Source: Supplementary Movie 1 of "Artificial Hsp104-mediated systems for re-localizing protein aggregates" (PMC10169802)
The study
The authors engineer budding yeast (Saccharomyces cerevisiae) with fusions of the aggregate-binding disaggregase Hsp104 to other proteins, and test what this does to protein aggregates, including mutant huntingtin, the cause of Huntington's disease. One fusion, ATS1, joins Hsp104 to Pea2, a component of the polarisome.

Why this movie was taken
It is a live example of a misfolding protein in cells carrying ATS1. The cells make mHtt103QP-GFP, a huntingtin fragment with an expanded polyglutamine stretch, constitutively from the GPD promoter. Green is mHtt103QP-GFP: diffuse signal is dispersed protein and bright spots are aggregates. The related figure panel uses ATS1 tagged with mCherry (red); whether the red channel is included in this file is unsure. The grey cell outlines appear to be transmitted light. Single panel, wide-field fluorescence, cells on an agar pad at 30 °C. 12 frames; the frame interval is not stated, and no clock or scale bar is seen in the frames checked.

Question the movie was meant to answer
In a dividing yeast cell carrying ATS1, where is the mHtt103QP aggregate over time, relative to the mother cell and its bud?

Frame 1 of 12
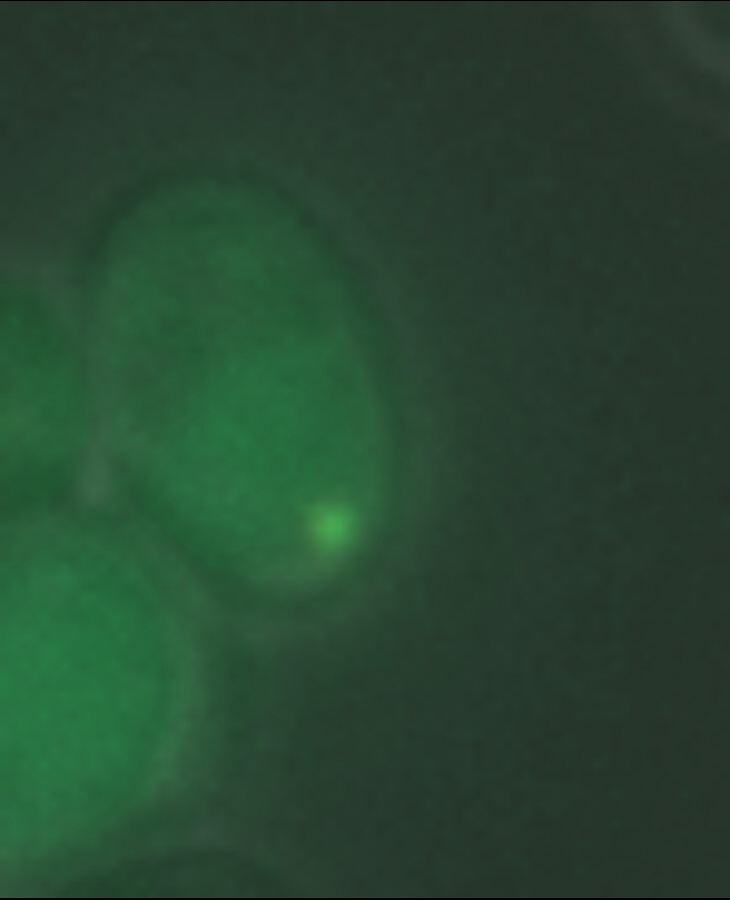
The system is a budding yeast cell handling a misfolding protein while it prepares to divide asymmetrically. The cell makes mHtt103QP-GFP all the time, so soluble protein continually feeds any aggregate that forms. Hsp104, working with Hsp70 and Hsp40 chaperones, normally pulls polypeptides out of aggregates. In earlier work on yeast, Htt103Q aggregates are mostly kept in the mother, which has been linked to actin cables and the polarisome (PMC4117435). Pea2 belongs to the polarisome, which gathers at sites of polarised growth such as the bud tip and promotes actin cable assembly there. By joining Hsp104 to Pea2, ATS1 could link aggregates to that growth site, and the movie asks whether this changes where the aggregate lies as a bud grows.

At this moment the central cell shows no clear bud. Most of its mHtt103QP is dispersed through the cytoplasm, but some has condensed into one compact aggregate near the cortex at one end of the oval cell. A second fluorescent signal coincides with the aggregate and is missing from the dispersed protein. It is most likely ATS1-mCherry, bound through its Hsp104 part. The left neighbour has a weak spot carrying the same two signals. The aggregate's cortical position would fit ATS1 holding it at a future bud site, but one frame cannot separate this from chance.

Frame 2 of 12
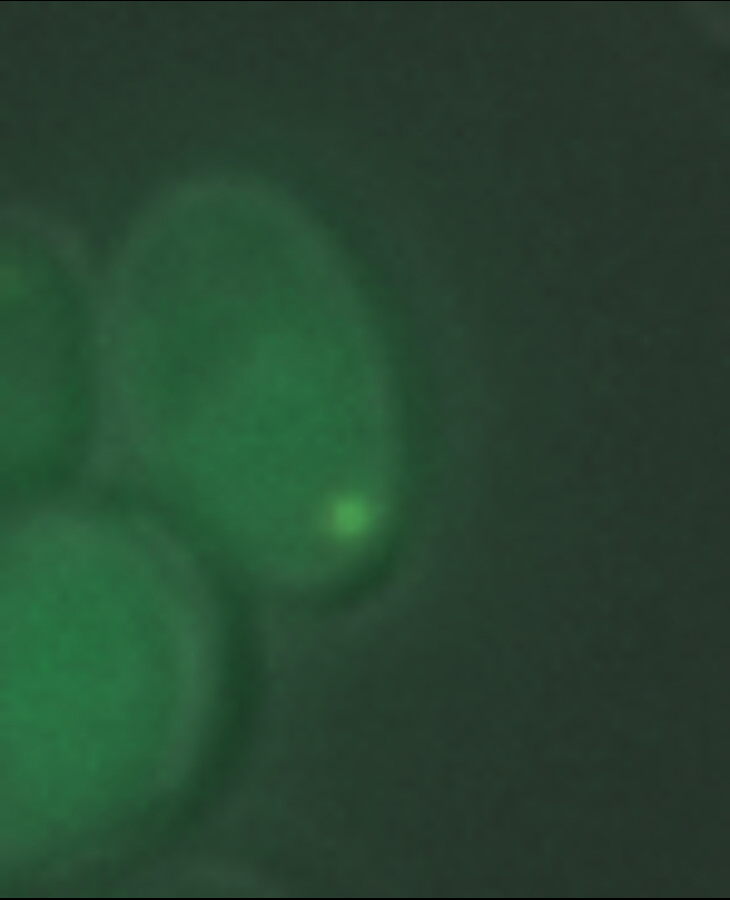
The cell keeps its mHtt103QP aggregate at the same end, just beneath the cortex, and still shows no clear bud. The aggregate's small displacement matches that of the whole cell, so it has hardly moved within the cytoplasm. It remains a single compact body amid dispersed mHtt103QP and still carries the probable ATS1-mCherry signal, with no visible fragmentation or dissolution. Any Hsp104-driven extraction is therefore either slow on this timescale or roughly balanced by new protein joining the aggregate.

Staying in place is what a cortical tether would produce, possibly ATS1 at a site of polarity. Crowding, attachment to an organelle or slow diffusion of a large particle could do the same, and the unknown interval limits how strongly two frames can argue for tethering. A bud emerging beside the aggregate would be more telling.

The left neighbour's small spot again carries mHtt103QP and the ATS1 signal together, so a small aggregate there is likely, although its other position suggests that it moves or that another has come into focus.

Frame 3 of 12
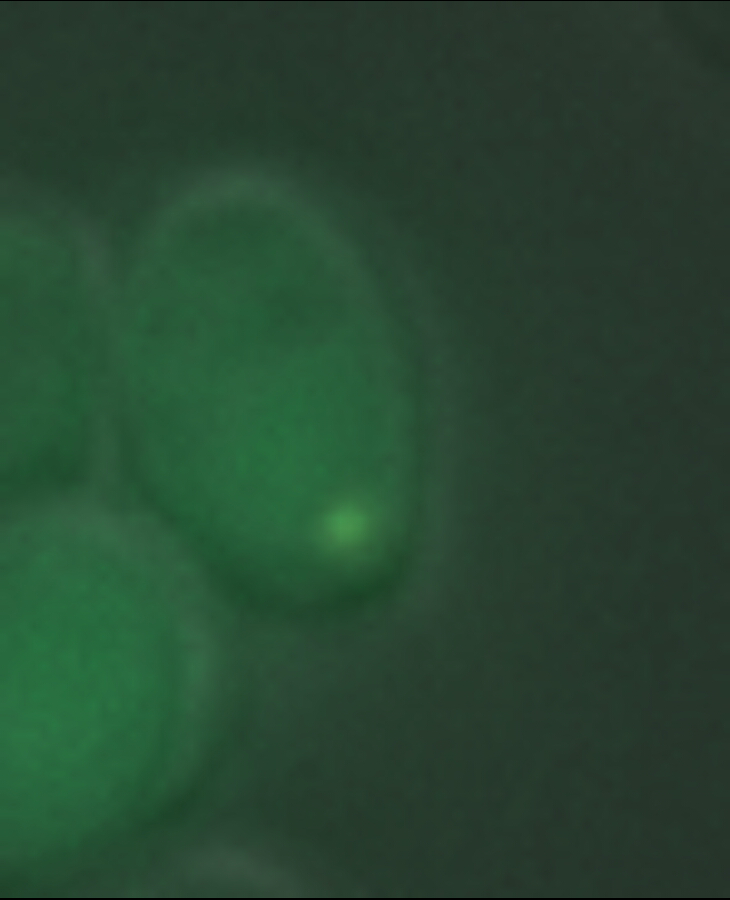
The cell still holds its mHtt103QP in one aggregate at the same end, with no bud beside it, so the system has changed little. The aggregate now sits slightly further from the lateral cortex. That small gap could be real local movement, as expected of a particle confined to this end but not rigidly fixed to the membrane. However, the outline and the aggregate both look softer, so a focus change or slight cell rotation could also explain it. For the same reason, the aggregate's broader, dimmer edge is not evidence of Hsp104-driven dissolution.

The dispersed mHtt103QP remains strong around the aggregate and weaker in the opposite half, where a vacuole probably excludes it. A vacuole there would crowd large particles toward this end, giving an explanation for the aggregate's position that needs no ATS1 tether. ATS1-mCherry signal does stay on the aggregate, so ATS1 probably binds it, but that does not show that ATS1 holds it here.

The spot in the left neighbour is out of view.

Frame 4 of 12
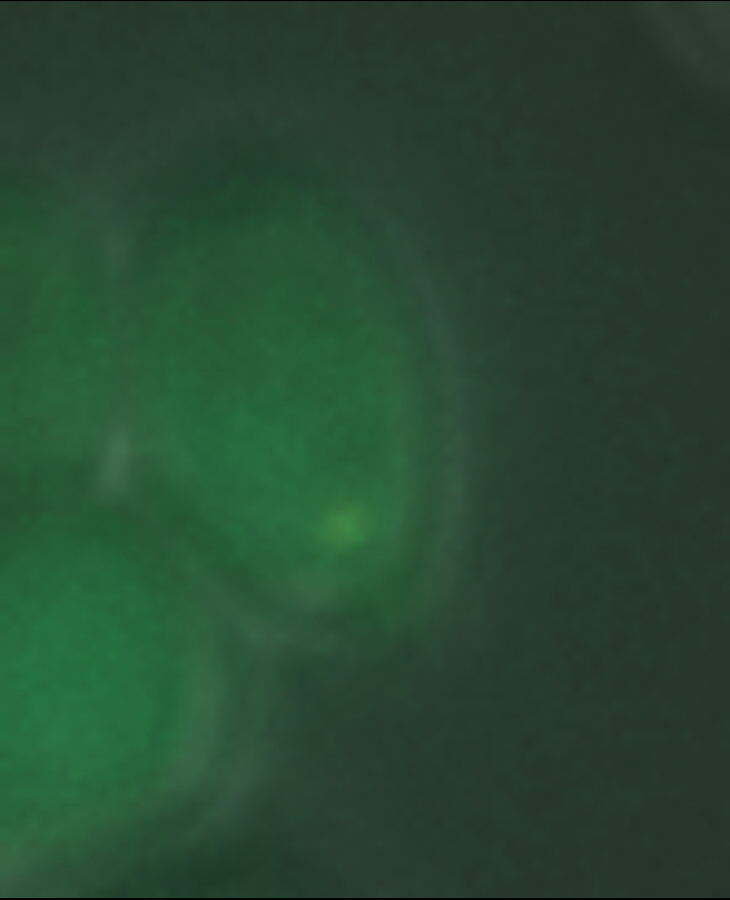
ATS1 now appears to mark the place where the cell is about to bud. Besides the aggregate, a faint patch of ATS1-mCherry signal lies at the cell's corner just beyond it, where a haze of mHtt103QP also bulges outward. In other yeast work, polarisome proteins gather at the incipient bud site before a bud is obvious (PMC6737964), so this is probably a polarity site, with a bud perhaps emerging below the focal plane. No neck or separate bud outline is visible.

The cell still holds one mHtt103QP aggregate at this end, slightly inward of its last position. Its mHtt103QP signal above the cytoplasm has fallen by about a third while its ATS1 signal has dropped only about a tenth. Hsp104-driven extraction could produce this, yet the cell outlines have also changed with focus, which may affect the two signals unequally. No fragments appear, and one dimmer frame does not establish dissolution.

The aggregate therefore lies beside a probable polarity site and carries ATS1 itself, which strengthens the case for a polarity-linked position without showing that the two ATS1 pools are joined.

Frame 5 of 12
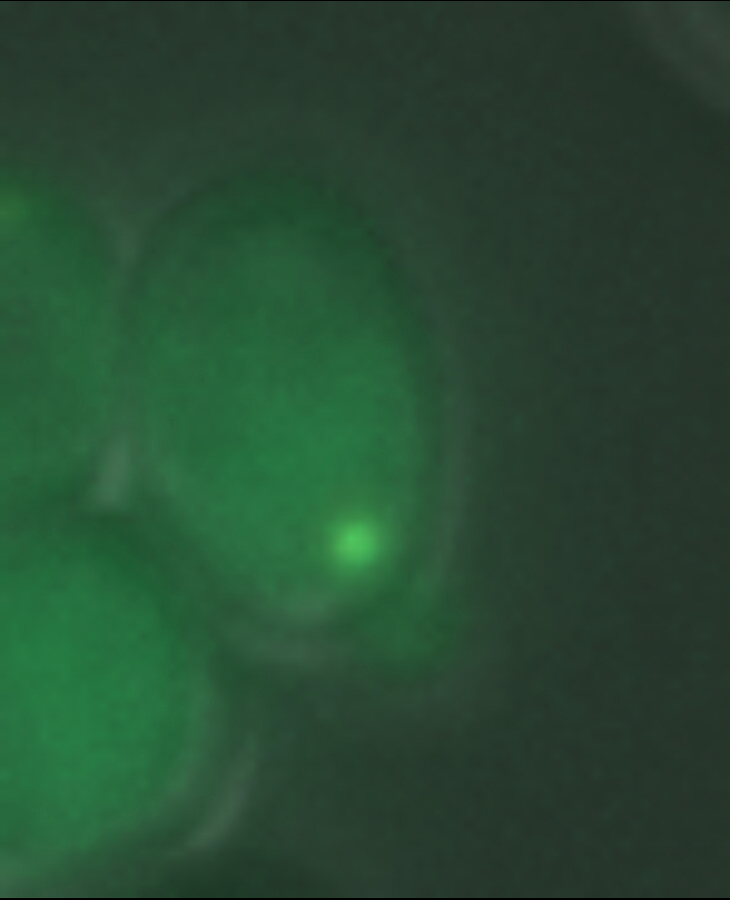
The cell now appears to be budding at the corner beside its mHtt103QP aggregate. The faint haze seen there before has become a small, rounded lobe of dispersed mHtt103QP projecting beyond the oval mother, with a dimmer gap between them. This is probably a young bud filling with cytoplasm as actin cables deliver membrane and wall material to it, although the neck is not resolved and better focus may explain part of its clearer appearance. A faint ATS1-mCherry signal lies in the lobe, as expected of a polarisome at a young bud.

The aggregate remains on the mother side, close to the presumed neck, with its own stronger ATS1 signal. Its position there before the lobe became clear favours a link to the polarity site, as ATS1 might provide, but chance or crowding remains possible.

The aggregate is bright and compact again, so its dimming in frame 4 was probably loss of focus, not dissolution. A spot has also reappeared at the edge of the left neighbour, again with both mHtt103QP and ATS1 signals, making a small aggregate there more plausible.

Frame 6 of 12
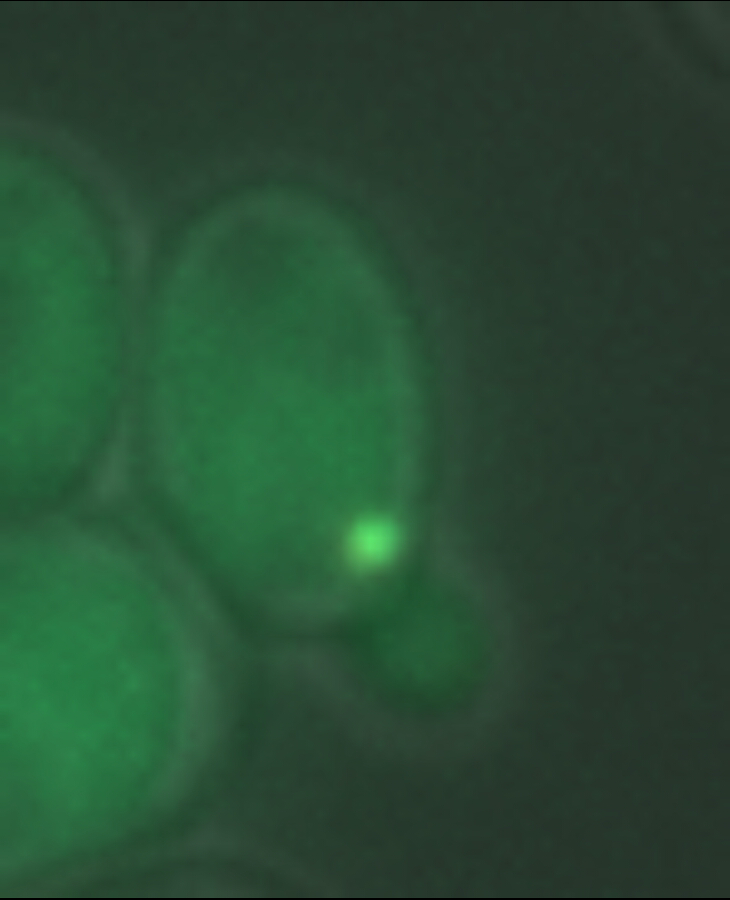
The cell is now clearly budding: the faint lobe of frame 5 has become a rounded daughter with its own outline beside the aggregate-bearing corner, confirming the bud suspected there. Polarised secretion is probably still enlarging it, though sharper focus also helps define it. Dispersed mHtt103QP fills the bud, so soluble protein has entered it; its weaker signal is expected from a thinner compartment.

ATS1-mCherry signal is now visible as a small patch at the bud's far end, matching the polarisome, which in other work is focused at the tip as buds emerge (PMC6737964). A second, much brighter ATS1 pool sits on the aggregate, which stays whole on the mother side, now nearer the lateral cortex and the bud's base. ATS1 thus reaches both places it was built to join, but the two pools are apart. Firm anchorage to the tip should carry the aggregate inside, which has not happened. It may be held near the neck, perhaps through actin cables running from the bud, or be too large or slow to pass. The aggregate looks brighter, but focus could explain that as readily as growth.

The left neighbour's spot is again out of view.

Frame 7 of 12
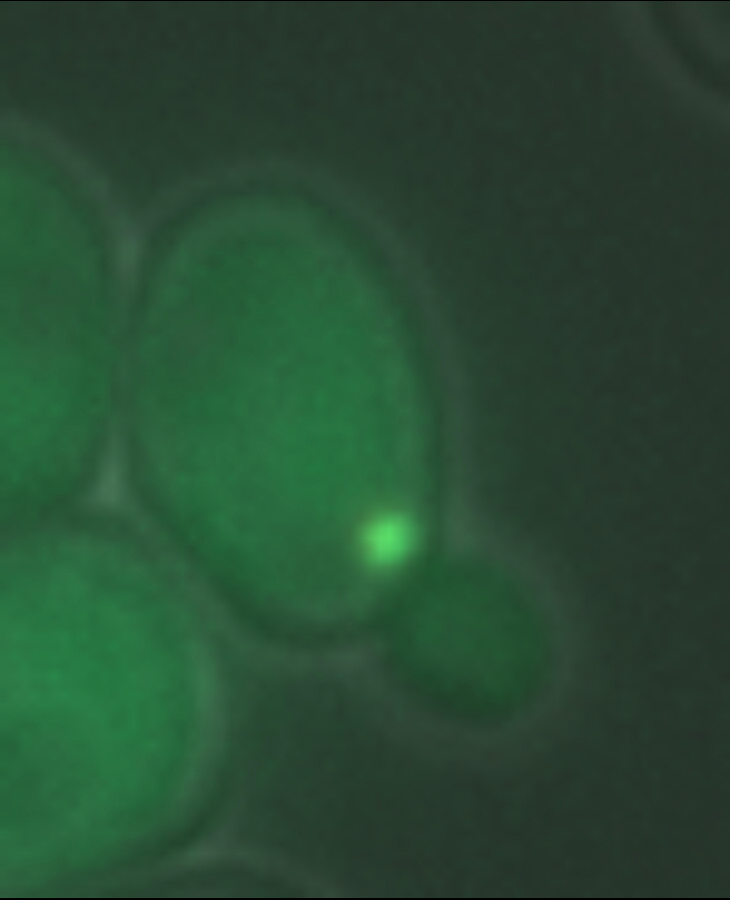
The daughter is growing quickly while the mother keeps the whole mHtt103QP aggregate. The bud's projected area is about a third larger than in frame 6 and it reaches further from the mother, so its volume may have grown by roughly 60%, allowing for some focus change. Secretory vesicles carried along actin cables probably supply this growth, and dispersed mHtt103QP fills the new space without forming a visible spot. ATS1-mCherry signal remains as a broad patch under the bud's far end, consistent with a polarisome directing secretion there.

The aggregate has shifted slightly, but so has the mother's edge, so it keeps its place under the lateral cortex beside the bud's base. The bud's far end, with its ATS1, is moving away without drawing the aggregate along, which further weakens firm anchorage to the tip polarisome. Retention near the neck on the mother side fits better. The aggregate's own ATS1 could contribute by holding it against actin cables or the cortex, but a narrow neck, organelle tethering or slow diffusion would give the same result. Its steady size and brightness show no net dissolution.

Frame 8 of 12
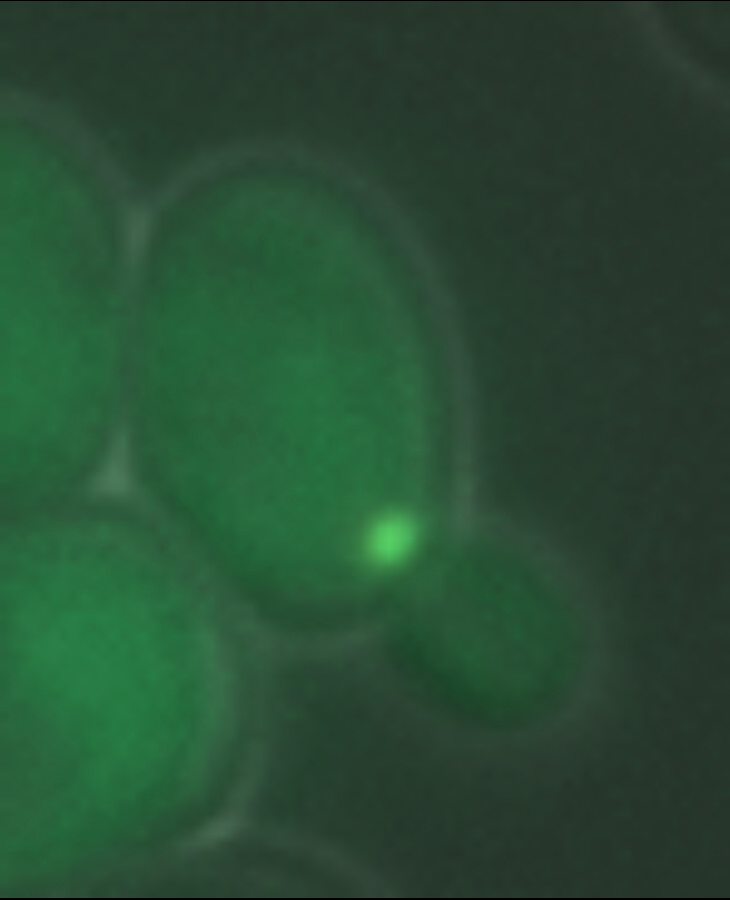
The daughter keeps enlarging while the mother still holds the whole mHtt103QP aggregate. The bud has lengthened outward, as expected if secretion is still directed mainly toward its far end, although changed focus softens its outline. A broad, weaker patch of ATS1-mCherry signal still lies in that far part, but its fading could be focus or the start of polarisome dispersal. Dispersed mHtt103QP fills the added volume and no bright spot appears there, so the bud is receiving soluble protein without a visible aggregate.

The aggregate remains single and compact beside the bud's base. The mother and its neighbours have shifted together while the aggregate has barely moved, so it may sit slightly closer to the neck, but the difference is small enough for cell tilt to explain. It has clearly not followed the advancing bud tip. This persistence through bud growth strengthens the case for retention on the mother side of the neck, probably by a local tether or confinement, without showing whether the ATS1 on the aggregate supplies it.

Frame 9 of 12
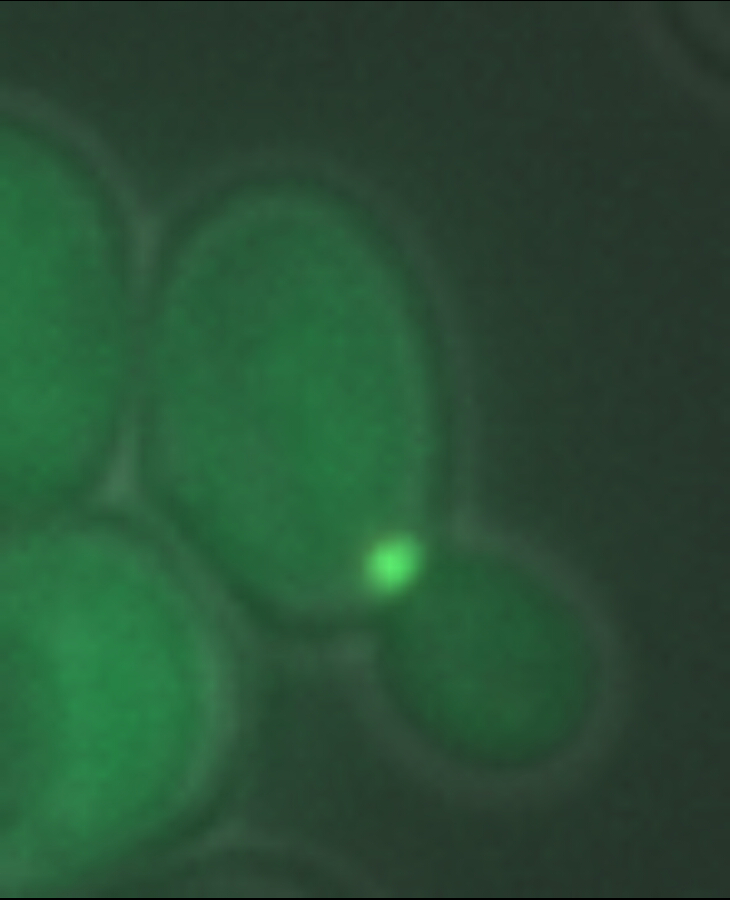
The mother still holds the whole mHtt103QP aggregate, but it now lies closer to the neck, almost touching the bud's base. It has moved toward the junction by roughly half its own width, while the notch where mother and bud meet has stayed nearly still. This is probably a real, short approach along the mother's cortex, though cell tilt or the changed focus could add to it. Drift of a confined particle or a pull along actin cables at the neck, perhaps through its ATS1, could each produce it. The aggregate looks slightly brighter, which focus can explain, and it shows no sign of dissolving.

The bud has grown further and become broader. The ATS1-mCherry patch is no longer spread under its tip; a small, faint ATS1 spot without a matching mHtt103QP spot lies instead inside its far half. In other yeast work, the focused polarisome signal at the tip vanishes as buds switch to more even growth (PMC6737964), and this change fits such a switch without proving it, since focus also changed. The bud still contains only dispersed mHtt103QP, so the aggregate has not visibly crossed.

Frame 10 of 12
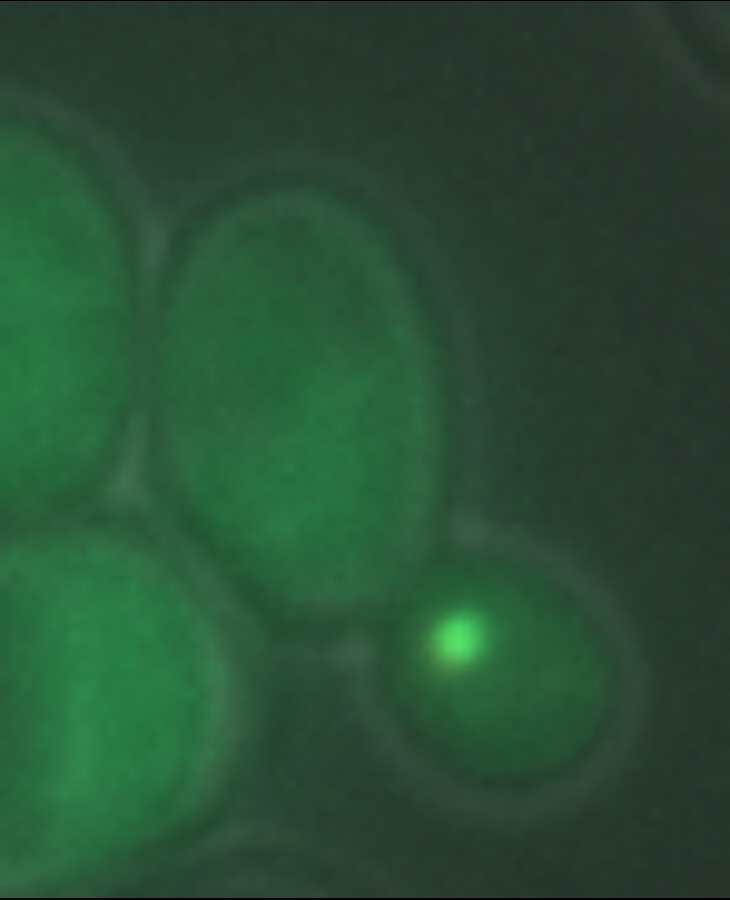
The mHtt103QP aggregate has crossed into the bud. The mother, which held it in every earlier frame, now has no bright spot, while a single spot of similar size and brightness lies in the bud's proximal part, a little over two aggregate widths farther along the path through the neck. Transfer of the intact aggregate is much likelier than dissolution and reassembly within one interval. The spot is well inside the bud's outline, so cell tilt cannot easily explain the move.

The aggregate's ATS1-mCherry signal has crossed with it at unchanged strength, so ATS1 probably stayed bound through the passage. A separate, faint ATS1 spot is still visible in the bud's far half, and the aggregate has stopped short of it, about a quarter of the way along the bud, so tip anchorage is not shown.

The long wait followed by quick passage suggests release from confinement or capture by transport. ATS1 could promote entry by linking the aggregate to polarity machinery in the bud, but chance diffusion or attachment to an inherited organelle remains possible.

The mother-side retention favoured in earlier notes was therefore temporary.

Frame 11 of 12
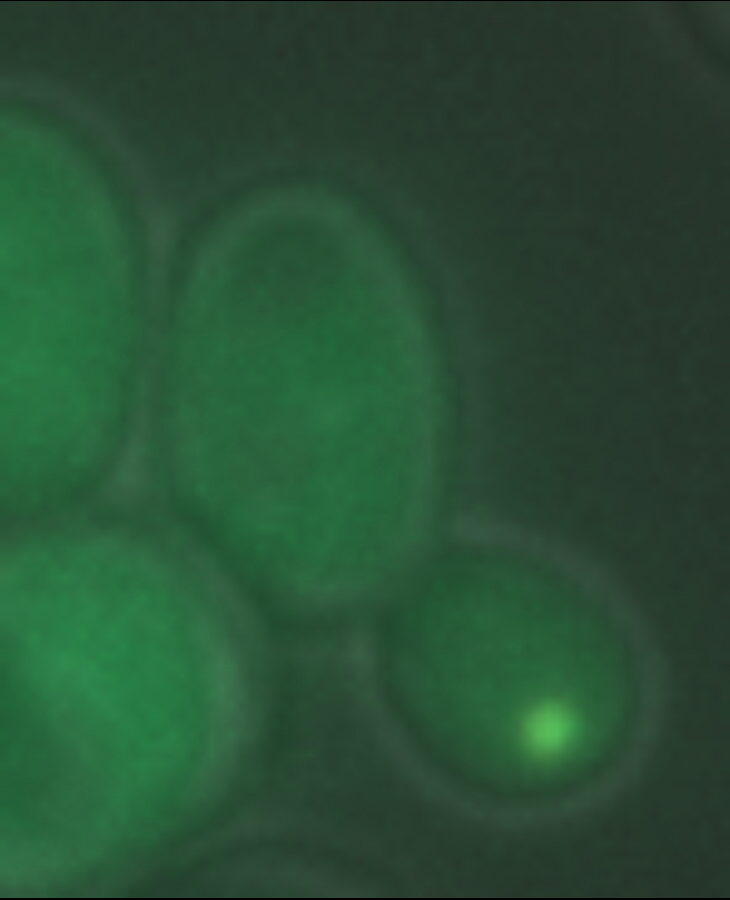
The daughter now carries the mHtt103QP aggregate deep into its far half, about three-quarters of the way from neck to tip, while the mother still has no bright spot. The aggregate has moved about three of its own widths since frame 10, roughly along the mother-bud axis, and the bud has lengthened by less than one width, so growth alone cannot explain the displacement. Frame 10's position short of the tip was a stage in transit.

The aggregate has reached the part of the bud where a separate ATS1-mCherry spot lay in frame 10, and that spot is no longer distinguishable beside the aggregate's brighter signal. Joining of the two is possible but was not seen. Two successive moves in the same direction suit directed transport or capture by ATS1 near the bud tip. In other yeast work, actin cables flow from the bud back toward the mother, so passive attachment to a cable should carry the aggregate the opposite way; myosin-driven cargo could move outward. Free diffusion inside the bud remains possible, and lasting tip anchorage is unproven.

The mHtt103QP spot is dimmer by about a quarter while its ATS1 signal is unchanged. Focus could affect the two unequally, so this does not show dissolution.

